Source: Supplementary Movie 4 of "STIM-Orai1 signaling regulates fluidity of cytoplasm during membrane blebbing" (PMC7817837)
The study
The authors film membrane blebs, rounded protrusions of the plasma membrane that expand and retract, in cultured human colorectal carcinoma DLD1 cells. They ask how the state of the cytoplasm is controlled during the bleb cycle, and test the part played by calcium ions.

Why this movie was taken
It is a drug test in which cytoplasmic calcium is manipulated artificially. One live DLD1 cell expresses the calcium sensor GCaMP6s (green, brighter when calcium rises) and Lifeact-RFP (red, labels actin filaments). The non-fluorescent calcium ionophore 4-bromo-A23187 (10 µM), which lets calcium ions cross membranes, is added at t = 0. It is a single panel with the two colours merged, from fluorescence confocal imaging. The printed clock is relative to drug addition and runs from -40 (read as seconds) to 07:10 (read as min:s); 95 frames over that span means about 5 s per frame. Scale bar 10 µm.

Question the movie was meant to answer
Does adding the calcium ionophore change the calcium signal and the blebbing of the cell, and if so how and when?

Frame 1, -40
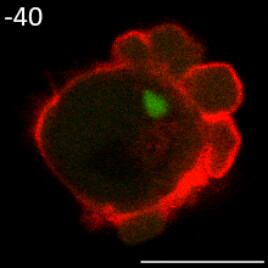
This rounded DLD1 cell is blebbing before the drug is added. It encloses its cytoplasm in a plasma membrane backed by a contractile actomyosin cortex. From other work, a bleb starts where membrane detaches from the cortex or the cortex ruptures. Pressure from cortical contraction then drives cytoplasm into the bulge, which expands with little actin beneath its membrane until a new cortex assembles and myosin pulls it back.

Several blebs, up to about 4–5 µm across, crowd one side of the cell and another protrudes from the opposite margin, apparently at different stages. Lifeact outlines some with a continuous actin rim, so they have probably rebuilt a cortex and are stalled or retracting. The large bleb with a faint, diffuse edge and the one at the opposite margin have little rim and are probably expanding or newly expanded, though one still cannot show direction.

GCaMp6s is dim through the cell body and only slightly brighter in the blebs, consistent with low resting calcium, although sensor amount also affects brightness. One compact intracellular patch is bright; it may be a calcium-rich compartment or accumulated sensor. The ionophore will test whether forcing calcium into the cytoplasm alters this cycle of expansion, actin reassembly and retraction.

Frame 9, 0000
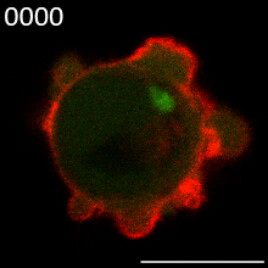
Before the ionophore can act, the cell completes a round of blebbing, showing that its bleb cycle takes tens of seconds. The faint bleb and the one at the opposite margin gain continuous Lifeact rims within about 15 s and then shorten, which supports the earlier reading that they were newly expanded. The large rimmed bleb shrinks almost completely into the cell margin over roughly 30 s, as expected if myosin contracts its rebuilt cortex. Whole-cell Lifeact falls by about a quarter over the 40 s, so Lifeact is already being lost to retraction, focus or bleaching before any drug is present.

Expansion is faster. Two new blebs appear between -15 and -05, one of them beside the bright actin left by retracted blebs. Both are filled with cytoplasm but almost lack an actin rim, so membrane has probably separated from the cortex there, with pressure filling the bulge.

From about -20 GCaMP6s brightens by roughly two-thirds across the cell body, from a very low level, and the blebs brighten too, while the compact patch dims slightly. This may be a small spontaneous calcium rise or a focus change; by the clock, it precedes the drug and cannot be credited to it.

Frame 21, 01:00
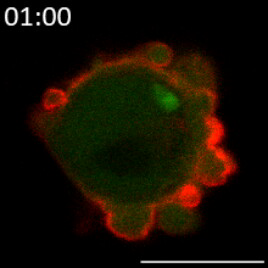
For the first minute in ionophore, the cell keeps blebbing vigorously, so the drug has not yet disrupted the cycle. The large bleb capped by actin is pulled flush within about 20–25 s as its Lifeact rim thickens, and this actin then thins by 40–50 s, probably through disassembly once retraction is complete. New blebs keep opening beside such sites. One that appears by 10 s is nearly free of Lifeact, finishes growing within about 10–15 s, gains a rim by 20–30 s, and is buckled and shrinking by 50–60 s, so cortex reassembly and contraction still work at roughly their pre-drug pace.

GCaMP6s in the cell body only wavers: it edges up to about 20 s, dips by 35 s and ends the minute about a quarter brighter than at drug addition. Newborn blebs look greener mainly because they lack actin, which is not evidence of local calcium entry. The ionophore is probably still mixing and entering membranes, or calcium pumps are offsetting the influx. One bleb-free margin has straightened and its Lifeact dimmed, perhaps from cortical remodelling or a shift in cell position relative to focus.

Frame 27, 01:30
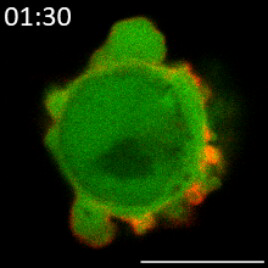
The ionophore's effect now becomes visible: cytoplasmic calcium climbs steeply, probably because entry has outrun the pumps that export or store it. GCaMP6s starts to brighten at about 01:10–01:15 and rises sharply through 01:30. The peripheral cytoplasm leads and the large round interior, probably the nucleus, follows, as if calcium enters at the surface and spreads inward. The compact patch barely changes and is nearly lost against its surroundings, which favours accumulated or already saturated sensor.

Blebbing continues as calcium rises. Older rimmed blebs still retract, while one bleb balloons beside the cell base between 01:05 and 01:15. Another bursts from an existing bleb at 01:15, reaching about 4–5 µm across by 01:25. Both new blebs acquire only thin Lifeact rims, and the first has hardly shrunk after 15 s. Lifeact also weakens in the older actin-rich clumps, beyond the shift in merged colour. High calcium may be slowing cortex reassembly or promoting actin severing, but it is too early to call retraction blocked.

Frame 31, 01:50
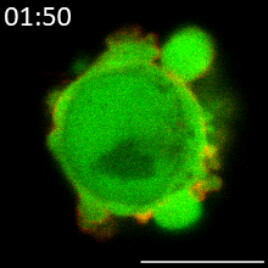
The rising calcium has not stopped the bleb cycle: the cell retracts old blebs while opening new ones. The two blebs from the previous interval crumple and shorten, most clearly by 01:45–01:50, so my suspicion of blocked retraction is not supported. Their weak Lifeact rims apparently still belong to a cortex that can contract.

Two new blebs break out beside recently retracted, actin-rich margin. One appears by 01:35, reaches nearly 4 µm by 01:40, then almost stops growing; the other swells from about 01:40 to 01:50. Both are smooth and nearly free of Lifeact, as expected where membrane has left the cortex, though the first gains a faint trace along one side.

GCaMP6s keeps rising in the cell body, more gradually after 01:40, but becomes much brighter in the new blebs. In the first, it brightens even after growth slows, suggesting local calcium build-up, perhaps through their large membrane area and weak calcium removal. More organelle-free cytosol, or the bleb filling the optical section, could contribute.

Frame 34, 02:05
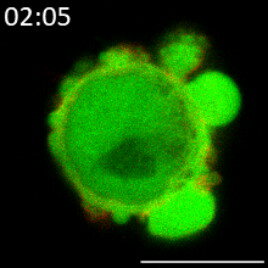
The cell still runs the full bleb cycle with calcium high, retracting one bleb while it inflates another right beside it. The large bleb that had nearly stopped growing gains a patchy Lifeact rim along one flank, then narrows and becomes irregular by 02:05, so cortex still reassembles and probably contracts. Next to it, a smooth bleb absent from this plane at 01:55 reaches about 2.5 µm by 02:00 and over 4 µm by 02:05, with almost no Lifeact. The other bright bleb widens to about 5 µm, mostly by 02:00, and gains only a trace of rim.

Actin is also being redistributed. The bright Lifeact clumps on the margin almost vanish, while a diffuse Lifeact band begins to strengthen around the round interior, probably the nucleus, including beside a margin with few blebs. Calcium may be favouring actin assembly near the nucleus over assembly at the cortex; in other cells a calcium influx does both within a minute through the formin INF2 (PMC5140269).

Calcium in the cell body has levelled off, perhaps because pumps now balance entry or the sensor is near its limit. GCaMP6s stays brightest in the growing blebs but fades in the retracting one, so calcium may fall as a bleb retracts, although its blurred edge suggests that it is also leaving focus.

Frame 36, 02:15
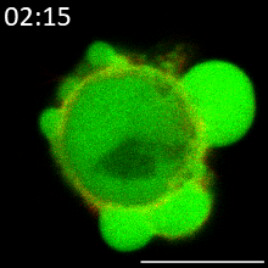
The balance is tipping toward expansion. The large bleb keeps inflating, from about 4.4 to 5.5 to 7 µm across in 10 s, without slowing, and is now bigger than any earlier bleb. It has almost no Lifeact rim, so probably no new cortex yet restrains its membrane. At the cell base, a bud about 1 µm across opens into a smooth 4 µm bleb against its neighbour, and two buds on the formerly quiet margins reach about 2 µm. Detachment is thus occurring around much of the cell, consistent with calcium weakening membrane–cortex attachment, though pressure or contractility could also have risen.

The Lifeact band at the base of the large bleb brightens while the bleb is still growing, as it does around the rest of the round interior. It is therefore not only old cortex left behind; new filaments are probably assembling close to the nucleus.

Recovery is not abolished: the narrowing bleb collapses into a faint, actin-bearing remnant, and the older basal bleb gains a thin Lifeact rim and shrinks slightly.

GCaMP6s stays level in the cell body but brightens in the basal bleb as it grows. The small new blebs remain dimmer, so a bleb does not begin with unusually high calcium; bleb thickness may contribute.

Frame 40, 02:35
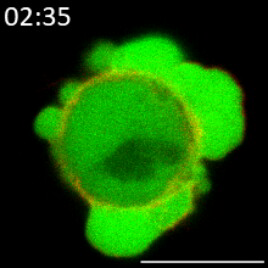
The cell rebuilds cortex even in its largest bleb, but later than before. The big bleb stops pushing outward by about 02:20 and flattens. A thin Lifeact rim appears on its outer face only about 25 s after it began to grow, against roughly 10–15 s for blebs born before calcium had risen far. It becomes clearer by 02:35, while the outline turns lumpy and draws in by nearly 1 µm, probably as new cortex begins to contract. The delayed rim leaves membrane unrestrained for longer, which could help explain the bleb's size. Its base meanwhile widens along the cell, as if membrane is still peeling. The Lifeact band around the round interior keeps brightening beneath it, so actin is not lacking in the cell but is concentrated away from the new membrane.

Pressure finds another weak spot: beside this bleb, a faint haze at 02:30 becomes a smooth bleb about 5 µm across by 02:35, without a Lifeact rim. Cytoplasm may be reaching it from the stiffening bleb, although it could also have grown into focus from outside the plane. It is bright when first clearly seen, so my claim that new blebs start dim was too general.

At the cell base, the older rimmed bleb flattens while its neighbour swells to about 5 µm, then gains a faint rim. GCaMP6s in the cell body stays level.

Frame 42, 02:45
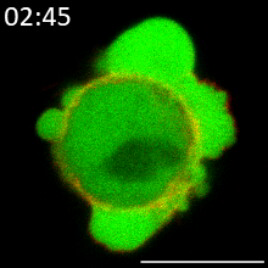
The cell now retracts its largest bleb while inflating the one beside it, so calcium-loaded cytoplasm can still be driven by cortical contraction. Lifeact thickens along the big bleb's outer face, and the smooth outline puckers into scallops as its upper shoulder draws in by about 1 µm. Such folding suggests that new cortex is shortening under excess membrane.

The neighbouring bleb advances about 1.5 µm and widens to roughly 7 µm, with almost no Lifeact rim. No actin partition separates the two, and one grows as the other shrinks. This strengthens the idea that cytoplasm passes directly between them, though the cell body could also supply it.

At the cell base, the larger bleb gains a clearer rim and shortens about 0.5 µm, while a small bud emerges beside its flattened older neighbour. The bud on the opposite margin barely changes, so not every detachment keeps expanding.

GCaMP6s stays level in the cell body but dims slightly in the retracting bleb, from falling calcium or simply a thinner bleb.

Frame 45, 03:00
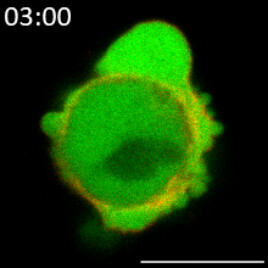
The cell has swung from expansion to retraction on nearly every side, so its cortex still contracts strongly about 100 s after calcium began to rise. The largest bleb falls from roughly 3 µm tall to little over 1 µm in 15 s, and its Lifeact rim gathers into clumps along the collapsing face. Small, dim, Lifeact-poor buds project between and beyond these clumps, probably surplus membrane pushed through gaps in the contracting cortex. The basal bleb, evenly rimmed, shortens by about 1.5 µm.

The neighbouring bleb stops advancing, gains a thin, continuous Lifeact rim by 02:55–03:00 and draws back slightly. Since it does not grow while the largest bleb empties fastest, direct transfer between them now looks less likely than I suggested; cytoplasm probably returns mainly to the cell body. Some may feed a faint haze appearing beside the basal bleb, possibly a new bleb outside the focal plane.

GCaMP6s stays nearly level in the cell body and dims as the largest bleb collapses. In the newly rimmed bleb it slips only by several per cent from a nearly saturated level as the rim forms, so actin recruitment needs no large fall in calcium, though a small one may accompany it.

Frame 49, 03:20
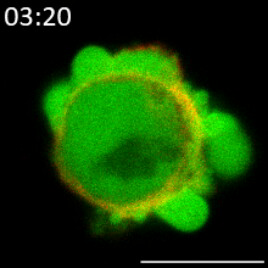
The retraction swing of the last interval was brief: within 20 s the cell is again retracting old blebs while opening several new ones. The largest remaining bleb falls from about 4.5 to 2 µm tall, fastest after 03:10, as its Lifeact rim thickens and crumples, so its rebuilt cortex is probably contracting. The basal bleb flattens into the margin by about 03:15.

Pressure finds weak spots beside these contracting sites. A bud on the shoulder of the shrinking bleb swells to over 3 µm, with no actin partition between them, so local cytoplasm transfer is plausible here. Another bud near the base reaches about 4 µm, and a smooth bleb about 5 µm long appears on the flank; it was a haze from 03:10, so it probably entered the focal plane late. All three almost lack a Lifeact rim.

GCaMP6s stays level in the cell body, stays bright in the new basal bleb and dims in the retracting one. Sustained high calcium thus still permits both expansion and retraction.

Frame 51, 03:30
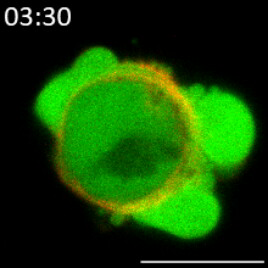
Expansion now outweighs retraction: as the large rimmed bleb collapses from about 2 to 1 µm tall, its Lifeact gathering into a thick double band, the cell inflates blebs on three other sides. The basal bleb pushes out only about 1 µm, but its attachment widens along the cell from roughly 4 to 7 µm, taking in small buds beside it. Membrane is probably peeling off the old cortex, whose Lifeact persists beneath. The bleb on the opposite margin also spreads until it joins the shoulder bleb, which has stalled and gained a faint rim.

I described the flank as one bleb, but at 03:20 it had two lobes, one bright and one dimmer. The bright lobe swells within 5 s into a bleb nearly 7 µm long, almost free of Lifeact, while the dim one shrinks to an edge with a trace of actin. A new bleb probably overtook an older, partly out-of-focus one.

GCaMP6s stays level in the cell body but is brightest in this bleb, from higher calcium or organelle-free cytosol filling the optical section.

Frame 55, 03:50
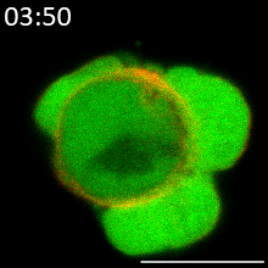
The cell now enlarges its blebs by peeling membrane sideways off the old cortex, so a few broad blebs replace several smaller ones. The basal bleb takes over the margin that carried a small bud by 03:35. Its newly detached part then balloons until the whole bleb spans nearly 10 µm at 03:50. Lifeact persists along its base, but since a Lifeact band already follows the whole round interior, this is probably old cortex and actin near the nucleus together. Under the flank bleb this Lifeact fades by about a third, as if some old cortex disassembles there. The flank bleb likewise takes in the buds on its shoulder, then swells there into a second lobe.

Older parts of the same blebs are already rebuilding cortex. A thin Lifeact rim forms on the flank bleb's outer face, which stops advancing, and more faintly on the older part of the basal bleb. Again the rim comes late, about 25–35 s after growth began, and membrane probably gives way where no new cortex restrains it. On the opposite side, the shoulder bleb flattens beneath its rim, so retraction still works.

GCaMP6s slips by only a few per cent in the cell body but dims slightly in the flank bleb before it shrinks. Thinning is therefore not the obvious cause; falling calcium or mixing with cell-body cytoplasm is possible.

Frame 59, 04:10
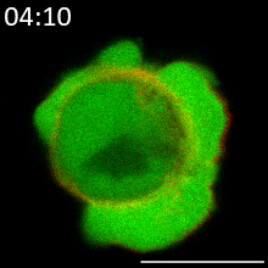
The cell pulls in the rebuilt cortex of its broad blebs while pressure opens new membrane at their edges. The flank bleb falls from nearly 5 to about 3 µm tall, speeding up slightly as its outer Lifeact rim strengthens and puckers, as expected of contracting cortex. Meanwhile its rim-poor shoulder lobe swells until about 04:00, then stalls and gains a faint rim. The basal bleb gains rim along its outer face but spreads about 1.5 µm sideways at its rimless edge.

Between these two blebs, the cleft fills by 04:05, leaving continuous cytoplasm without an actin partition. The last attachment there has probably peeled away, so cytoplasm can pass between them. Lifeact at their base looks broader and more diffuse, perhaps old cortex disassembling.

On the opposite side, the flattened bleb thins further while a faint neighbouring bud grows to about 2 µm tall, mostly by 04:05. GCaMP6s remains far above rest in the cell body but has drifted about 15% below its early plateau, through bleaching or slow calcium removal. It is dimmer in this new bleb, which may lie partly out of focus.

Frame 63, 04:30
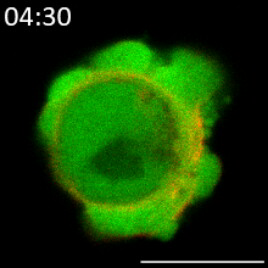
The cell retracts both broad blebs by contracting their rebuilt cortex while membrane gives way elsewhere. The flank bleb collapses from about 3 to 1 µm tall, fastest in the first 10 s, and its puckered Lifeact rim gathers against the old cortex. The basal bleb's oblique face draws in nearly 2 µm as its rim thickens and straightens; a small rim-poor bud remains at its corner.

At the junction of the two, a dim bulge at 04:15 becomes a bleb about 2 µm tall. A Lifeact band lies across its base, so membrane probably detached from, or broke through, newly rebuilt cortex. That cortex therefore gives no lasting protection. The shoulder lobe, which had stalled, swells outward again with a blurred edge, perhaps a new bleb entering focus.

On the opposite side, the bud widens to about 5 µm and its GCaMP6s brightens, while another bleb swells beside the flattened one. GCaMP6s stays high in the cell body, so sustained calcium still supports the whole cycle.

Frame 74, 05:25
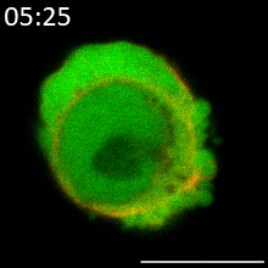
The cell merges its separate blebs into one broad detachment, then starts rebuilding cortex over it. By 04:40 cytoplasm fills the cleft beside the shoulder, and by 04:50 a smooth bleb about 12–13 µm wide joins the neighbouring bulges. It has almost no Lifeact rim, so membrane has probably peeled away between the former blebs. The Lifeact band hugging the round interior stays unbroken beneath it, fading by about a third.

From 05:00 a rim appears on the shoulder face and strengthens, while this face flattens from nearly 4 to just over 2 µm tall, probably under cortical contraction. The rim-poor far end bulges outward meanwhile, so pressure may redistribute cytoplasm within the shared space.

The basal bleb retracts by about 05:00; its corner bud and the junction bleb first grow, then crumple into small buds. The blurred shoulder edge fades with traces of Lifeact, so it was more likely an old lobe receding than the new bleb I suggested.

GCaMP6s holds steady in the cell body, so cortex rebuilds without a global calcium fall. Under the newly rimmed shoulder, however, it declines by about 15% as the face flattens, from lower local calcium, mixing with the cell body or a thinner bleb.

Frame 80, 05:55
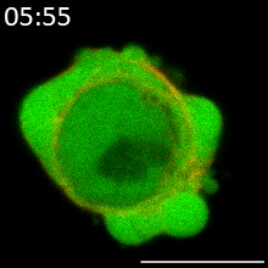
The cell empties one end of its broad detachment while filling the other, supporting the idea that contraction moves cytoplasm through this shared space. The shoulder face is drawn down to about 1 µm as its Lifeact rim thickens, and small buds push through beside it, whereas the rim-poor far end advances nearly 2 µm. No actin partition separates them, though a dim bulge entering focus at 05:30–05:40 also contributes to the growing end.

Elsewhere, the crumpled buds give way to new blebs. A basal bleb expands by 05:40 and gains a trace of rim. Beside it, a small bleb bright in GCaMP6s appears at 05:40, grows fastest at 05:45–05:50 and then slows near 3.5 µm. A flank bleb swells, and the cleft with its neighbour vanishes by 05:55, probably as the remaining attachment peels.

Lifeact thins along the basal cortex and disperses from a flank clump, perhaps through disassembly. GCaMP6s stays high in the cell body, so blebbing remains vigorous almost five minutes after calcium rose.

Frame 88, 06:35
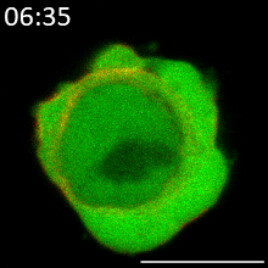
The cell shifts its blebbing to the other side: it retracts the old broad detachment while opening an even wider one around the base and flank. By 06:10 the shared space has emptied, its outer Lifeact rim lying against the old cortex, so the passage feeding the far end is nearly closed. That end gains a rim, then falls from about 3 to 2 µm tall, fastest after 06:20, and puckers as its new cortex probably contracts. A bleb forms outside the thick Lifeact band left behind and is slowly gaining a partial rim.

The two basal blebs fuse by 06:10–06:15. Between 06:20 and 06:30 the bulge swallows the flank clump and its buds, and a rim-poor bleb spreads over the recently retracted shoulder, though an earlier haze suggests it partly entered focus. Lifeact beneath both is faint and diffuse, suggesting old cortex is disassembling.

GCaMP6s dims in the shrinking end but stays high in the cell body, so cortical cycling continues without global calcium recovery.

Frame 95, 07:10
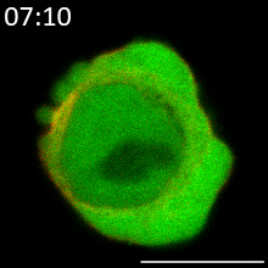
The cell is still cycling seven minutes after ionophore, shifting cytoplasm around its edge as cortex contracts in one place and membrane peels in another. The shoulder bleb gains a Lifeact rim along its flank side from about 06:45, and this side draws in by about 1 µm. Its rim-poor far end advances about 1.5 µm, mostly by 07:00, and joins the bleb outside the old Lifeact band. That band fades and spreads, probably through disassembly, before new rim extends over the shoulder.

On the opposite side, the rimmed end collapses by about 06:50, and dim buds project past its gathered Lifeact. The flank bleb swells, then gains rim and turns angular, while its cleft with the base deepens until 07:00 and fills by 07:05 as membrane bulges there.

GCaMP6s stays high in the cell body. Sustained calcium therefore did not stop expansion, cortex rebuilding or retraction here, but it went with a slower cycle. Growth lasts about 12–26 s instead of 8–13 s, and the rim comes 25–37 s after growth begins instead of about 9–16 s. Blebs also became broader and fused more. Delayed cortex assembly or weaker attachment would fit, but one cell without a vehicle control cannot prove cause.

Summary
This rounded DLD1 cell blebs because its contractile actomyosin cortex pressurises the cytoplasm. Membrane separates from the cortex, cytoplasm inflates it within seconds, and a new Lifeact-labelled cortex assembles and draws it back, usually over tens of seconds.

Before the drug (-40 to 0), GCaMP6s is dim, though it rises a little from -20, and blebs reach about 4–5 µm, many with strong rims. Blebbing continues largely unchanged for the first minute. Calcium begins rising clearly at about 01:10, climbs steeply to 01:40 and plateaus by about 01:50. Interior signal drifts down by about 15% by 04:10 and then holds, without recovery to baseline. Lifeact falls throughout the first two minutes, starting before the drug, and its whole-cell total then stays nearly constant. From about 02:00, Lifeact shifts from blebs and margin clumps to a band around the round interior, probably the nucleus.

From about 02:10 expansion becomes more extensive. One bleb reaches about 7 µm by 02:15, and another peels sideways to nearly 10 µm by 03:50. Neighbouring blebs merge into a detachment 12–13 µm wide by 04:50. These broad blebs still rebuild thin rims and retract, for example at 02:45–03:00 and 04:10–04:30. At 07:10 detachments cover much of the cell edge, and cycling continues.

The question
The calcium half is answered clearly: after roughly a 70 s delay, GCaMP6s rises about fivefold in displayed brightness throughout the cell (compare 01:00 with 01:30 and 02:05) and stays high to 07:10.

The blebbing half is answered for this cell: the expansion phase becomes longer, and from about 02:10 blebs are larger, broader and more often fused (02:15, 03:50, 04:50, 07:10). In five traceable blebs born before 01:15, growth lasted 8–13 s and the Lifeact rim reached half strength about 9–16 s after growth began. In blebs born after 01:40, growth lasted about 12–26 s and the rim took about 25–37 s (for example 02:00 to 02:25, and 03:10 to 03:45). Retraction began 19–33 s after growth started in the early blebs and 30–50 s in the later ones. Expansion, actin reassembly and retraction all persist. Calcium rose first, which fits calcium delaying cortex assembly or weakening attachment; calcium-dependent CaMKII assemblies that draw water into DLD1 blebs are another proposed route (PMC13083957). However, there is only one cell, one optical plane, frames 5 s apart, no vehicle or calcium-free control, and a short baseline, so causation is not established.

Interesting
1. Lifeact builds a band hugging the round interior after calcium rises. From 01:50 to 02:50 it roughly doubles on a flank with few blebs, and it brightens even beneath the growing 7 µm bleb, so it is not just old cortex left behind. Between 01:40 and 03:00 Lifeact near the interior gains about a third while that farther out falls by about two-thirds. In other cells ionophore triggers INF2-dependent perinuclear actin and cortical loss within 60 s, reversing in the next 60 s (PMC5140269); here the band lasts to 07:10 with calcium high. Confidence in the shift is high, in INF2 low, because retracted rims also pile up there. Image nuclear-envelope and membrane markers, with and without INF2.

2. GCaMP6s is brighter in many large, rim-poor blebs than in the cell body, and often starts dimming about when the rim forms. An untreated DLD1 bleb in Supplementary Movie 3 is about twice as bright as nearby cytoplasm and also dims on retraction, so ionophore does not create the pattern. Calcium may be regulated locally, but organelle-free cytosol and bleb thickness could mimic this, and the brightest blebs here are partly saturated (01:45–03:40). Confidence is high in the pattern and low in the cause. Use a ratiometric sensor plus an inert volume dye.

3. One end of a shared detachment sometimes fills as the other contracts (05:25–05:55), suggesting cytoplasm flows directly between blebs. Confidence is low to moderate, because other blebs moved through focus. Photoactivate a cytosolic tracer in one end during fast volumetric imaging.

